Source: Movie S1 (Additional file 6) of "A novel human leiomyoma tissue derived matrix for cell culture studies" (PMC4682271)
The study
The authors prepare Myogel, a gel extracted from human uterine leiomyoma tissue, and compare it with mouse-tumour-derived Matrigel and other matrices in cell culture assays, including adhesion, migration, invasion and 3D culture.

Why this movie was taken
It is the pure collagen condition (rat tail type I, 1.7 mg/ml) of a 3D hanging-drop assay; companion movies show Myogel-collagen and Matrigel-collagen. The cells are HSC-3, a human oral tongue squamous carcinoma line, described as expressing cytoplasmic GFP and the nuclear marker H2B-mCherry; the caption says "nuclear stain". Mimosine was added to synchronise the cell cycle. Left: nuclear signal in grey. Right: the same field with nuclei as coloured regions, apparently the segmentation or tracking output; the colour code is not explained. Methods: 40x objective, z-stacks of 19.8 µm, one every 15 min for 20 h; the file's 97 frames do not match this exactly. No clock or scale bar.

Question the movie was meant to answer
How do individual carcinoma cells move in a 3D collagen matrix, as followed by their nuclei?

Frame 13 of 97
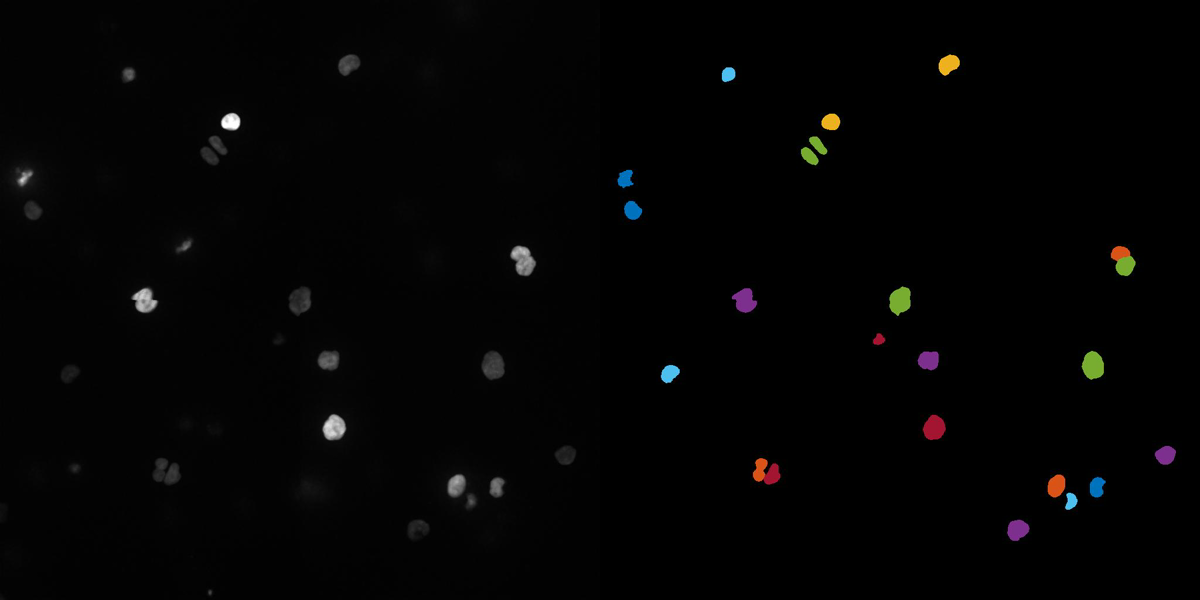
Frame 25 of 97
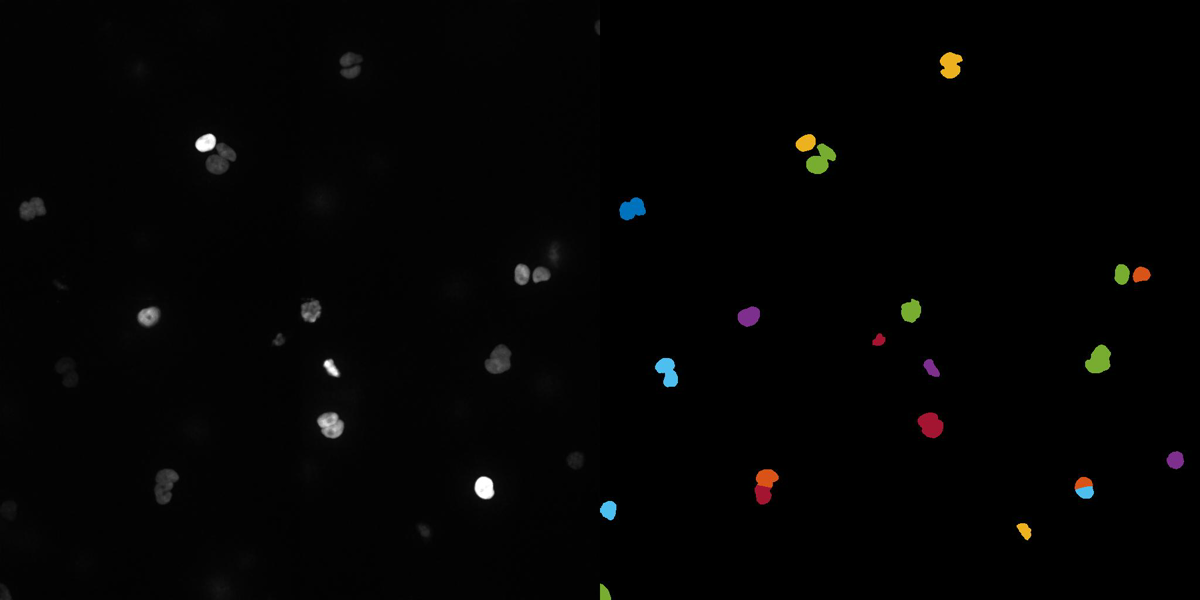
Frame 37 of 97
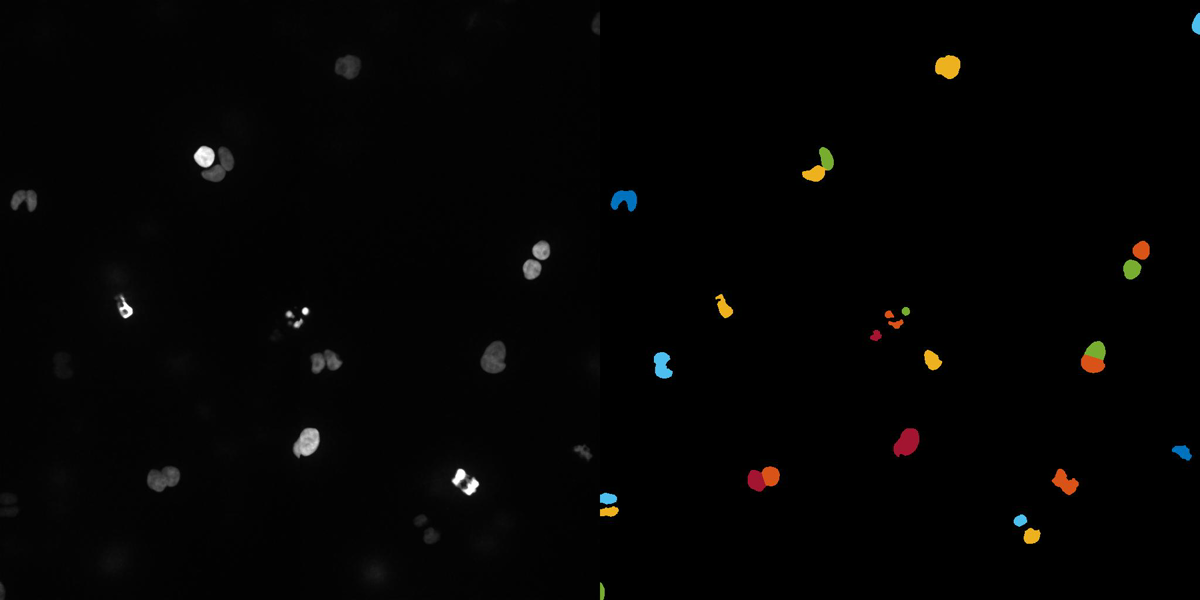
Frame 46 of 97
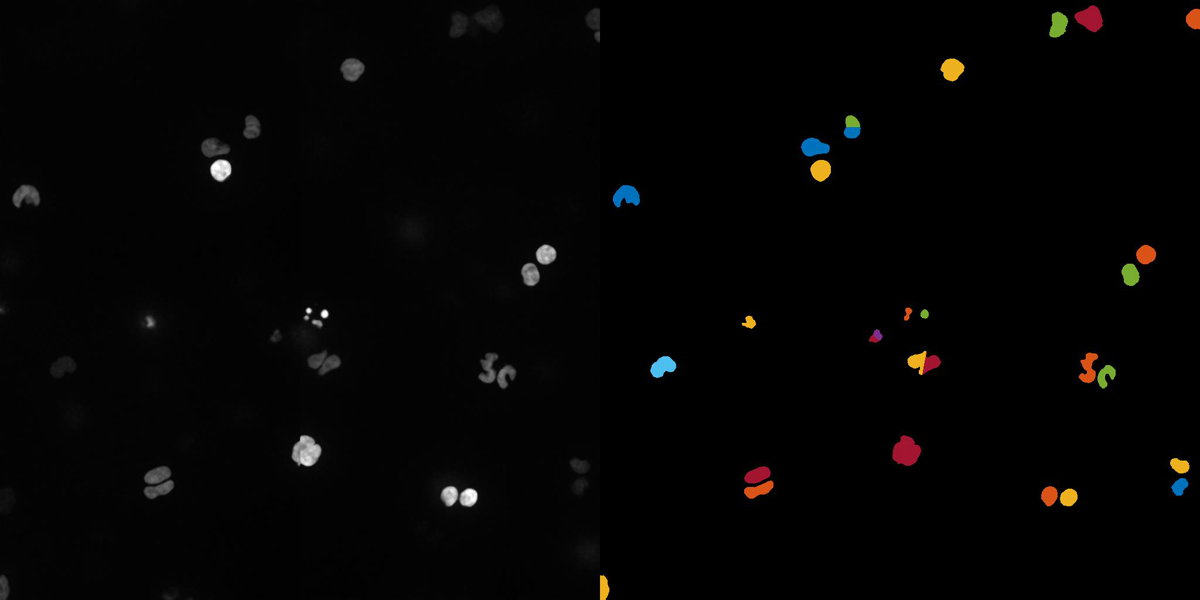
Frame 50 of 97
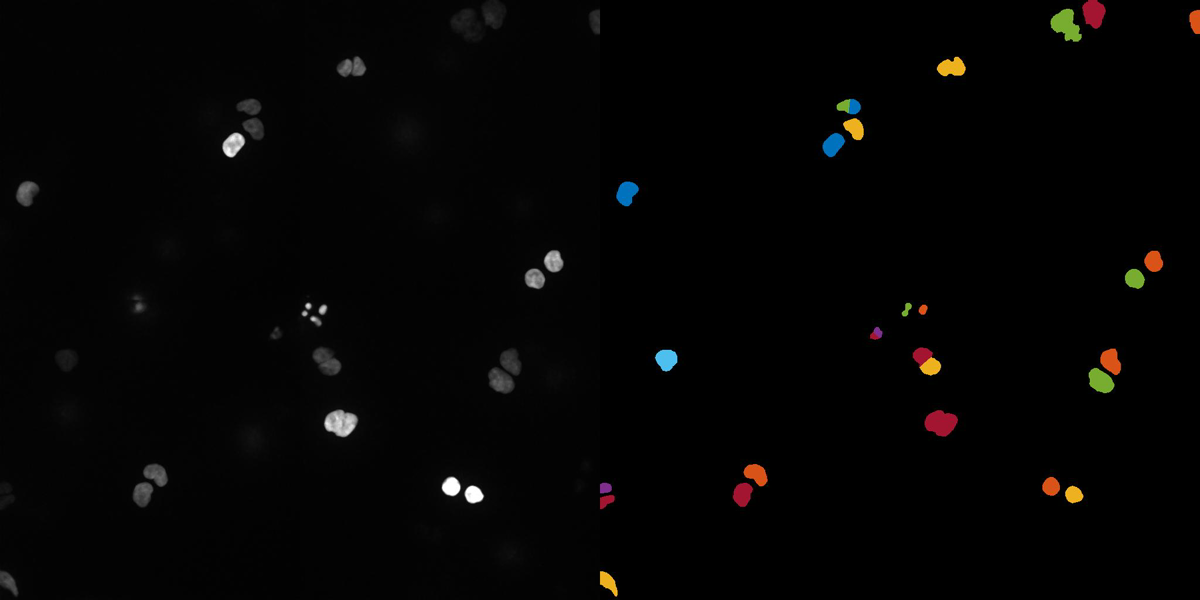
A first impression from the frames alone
A condensed, apparently mitotic cell covers about five nuclear diameters in an hour and then divides. Seen: a condensed chromatin mass beside the right-hand pair appears to travel about five nuclear diameters between frames 27 and 32, narrows to a plate and separates, while its neighbours hardly move. It is probably the fastest displacement in the movie. Established: adherent cells usually round up and weaken matrix adhesion in mitosis, so fast travel at that stage is unexpected. Inference: it may have been carried along a gel void or fluid track, pushed, or moved by adhesion-poor bleb-based motility. Two different cells crossing the slab in turn is the main alternative.

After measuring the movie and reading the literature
A dividing cancer cell moved fast mid-mitosis
In one of eight briefly visible dividing cells in this film, chromosomes already condensed for division appeared to shift about five nuclear widths over three frames before separating, while the other seven moved much less; why it moved is untested.

What cannot be settled comes first: the file has no z-stack, cytoplasm, beads or collagen signal, so the identity of the cell is inferred from the image sequence and the cause of its movement is untested.

Most cells loosen their grip and round up to divide, and usually stay put. In this film of tongue-carcinoma nuclei in collagen, one of eight fleeting mitoses did not. Its chromatin was clumped beside the right-hand pair at frames 25-28, formed a plate at 29-31 and split at 32. It was almost parked while clumped, then moved 47, 46 and 32 px, a net 4.7 nuclear diameters, and only about 13 px into anaphase. It went down, then right. In-focus nuclei moved a median of 5 px and 22 px at the 99th percentile, with little drift.

One cell is the best reading: stages in order, similar signal at frames 29-31, nothing left behind. The largest step, 28 to 29, is the weakest link. Signal changes with focus, one other mitosis is as bright, and two plates do appear near each other elsewhere. I put one cell at about 88%.

The context matters. Raised contrast shows many out-of-focus nuclei with a median linked step of 13 px and a 90th percentile of 39 px. Such fast steps (over 25 px) make up 26% in pure collagen, 14% in Myogel-collagen and 0.9% in Matrigel-collagen. This cell probably belongs to that population, so its speed is not peculiar to mitosis; a blur leading to it over frames 20-24 may be the same cell, but the link is weak.

Its speed is unusual for a mitosis here. The other seven gave 15 steps, 14 of them 2-20 px and one uncertain 27 px. Two mitoses in Myogel-collagen frames 60-75 were nearly stationary; the other movies were not fully searched.

Weak attachment plus displacement is my preferred cause, by inference. Against it, seven comparable cells did not travel, no field-wide flow is seen, and the blurred population moves persistently (cosine 0.31), which favours active migration, at least in interphase. Local flow, a push from the touching pair and active motion while condensed all remain open.

The source paper plots mean speed only (Figure S2), did not use mitosis nodes in tracking and, in the passages read, does not mention this event. The nearest opened paper, PMC8445979, shows adhesion falling in M phase. What is new is one displaced metaphase cell in collagen: a single case of a known kind.

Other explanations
1) Two or more cells crossing the slab in turn, about 10-12%. For: 15-min sampling, steps of two diameters; at f59 in event e5 two plates are visible close together, so neighbouring mitoses do occur. Against: stage order, similar signal, nothing left behind. Deciding test (z-stack) not available.
2) Active motility while condensed, about 20%. For: persistence of the blurred population. Against: none of the other seven travelled as far; cell outline not visible.
3) Push or tow by the rotating pair it touched at f26-28, about 10%. For: contact just before departure. Against: motion continues two more frames away from the pair.
4) Local flow: not tested, because no measurable blob lay nearby at f28-31. Field-wide flow is not seen. It is one route within the passive explanation.
5) Stage drift, splice or repeat, under 1%.
6) Chromosomes shifting inside a stationary cell: unlikely, since 4.7 nuclear diameters exceeds a rounded cell (inference).

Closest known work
Nearest opened: PMC8445979 (passages), adhesion strength of HeLa cells falls in M phase. Same: weakly held mitotic cells. Left as new: one metaphase cell seen displaced about five nuclear diameters in a collagen culture before anaphase.
- PMC10104879 (passages opened): mitotic HeLa cells do not strengthen matrix adhesion. Differs: force measurement, no travel.
- PMC7887597 (passages opened): mitotic cancer cells push on collagen. Differs: matrix deformation, no long-range travel in the passages read.
- PMC4872764 (passages opened): division axis in 3D collagen. Differs: orientation, not travel.
- PMC9106588, PMC10165398, PMC9337749: not opened, seen only in search results.
All ten searches found no report of a metaphase carcinoma cell travelling several diameters in collagen; they cover only titles and abstracts in open PMC.

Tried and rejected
- Drift and duplicate frames: tested, rejected.
- Field-wide flow: tested, not found; local flow at f28-31 untestable.
- Flux as identity: similar at f29-31 but rising 15.0k to 17.8k, falling to 4.7k at f32, and rising from about 8k to 14k over f24-27 with focus. It does not prove identity, especially before f28.
- First f28 centroid was contaminated by the bright pair and gave 56 px for f28-29; replaced by 47 px.
- Second blur track failed numerically at f24.
- Fleeting-mitosis detector recovers this event in S1 but in S2 mainly returned moving interphase nuclei (96 hits); the plate filter gave 15 and 6 hits in S2 and S3, which I did not classify. A full mitosis count in S2 and S3 was not done within the call budget.
- The S3 persistence test had no usable steps.
- Out-of-focus steps include some linking and halo errors; percentiles depend on detection threshold.

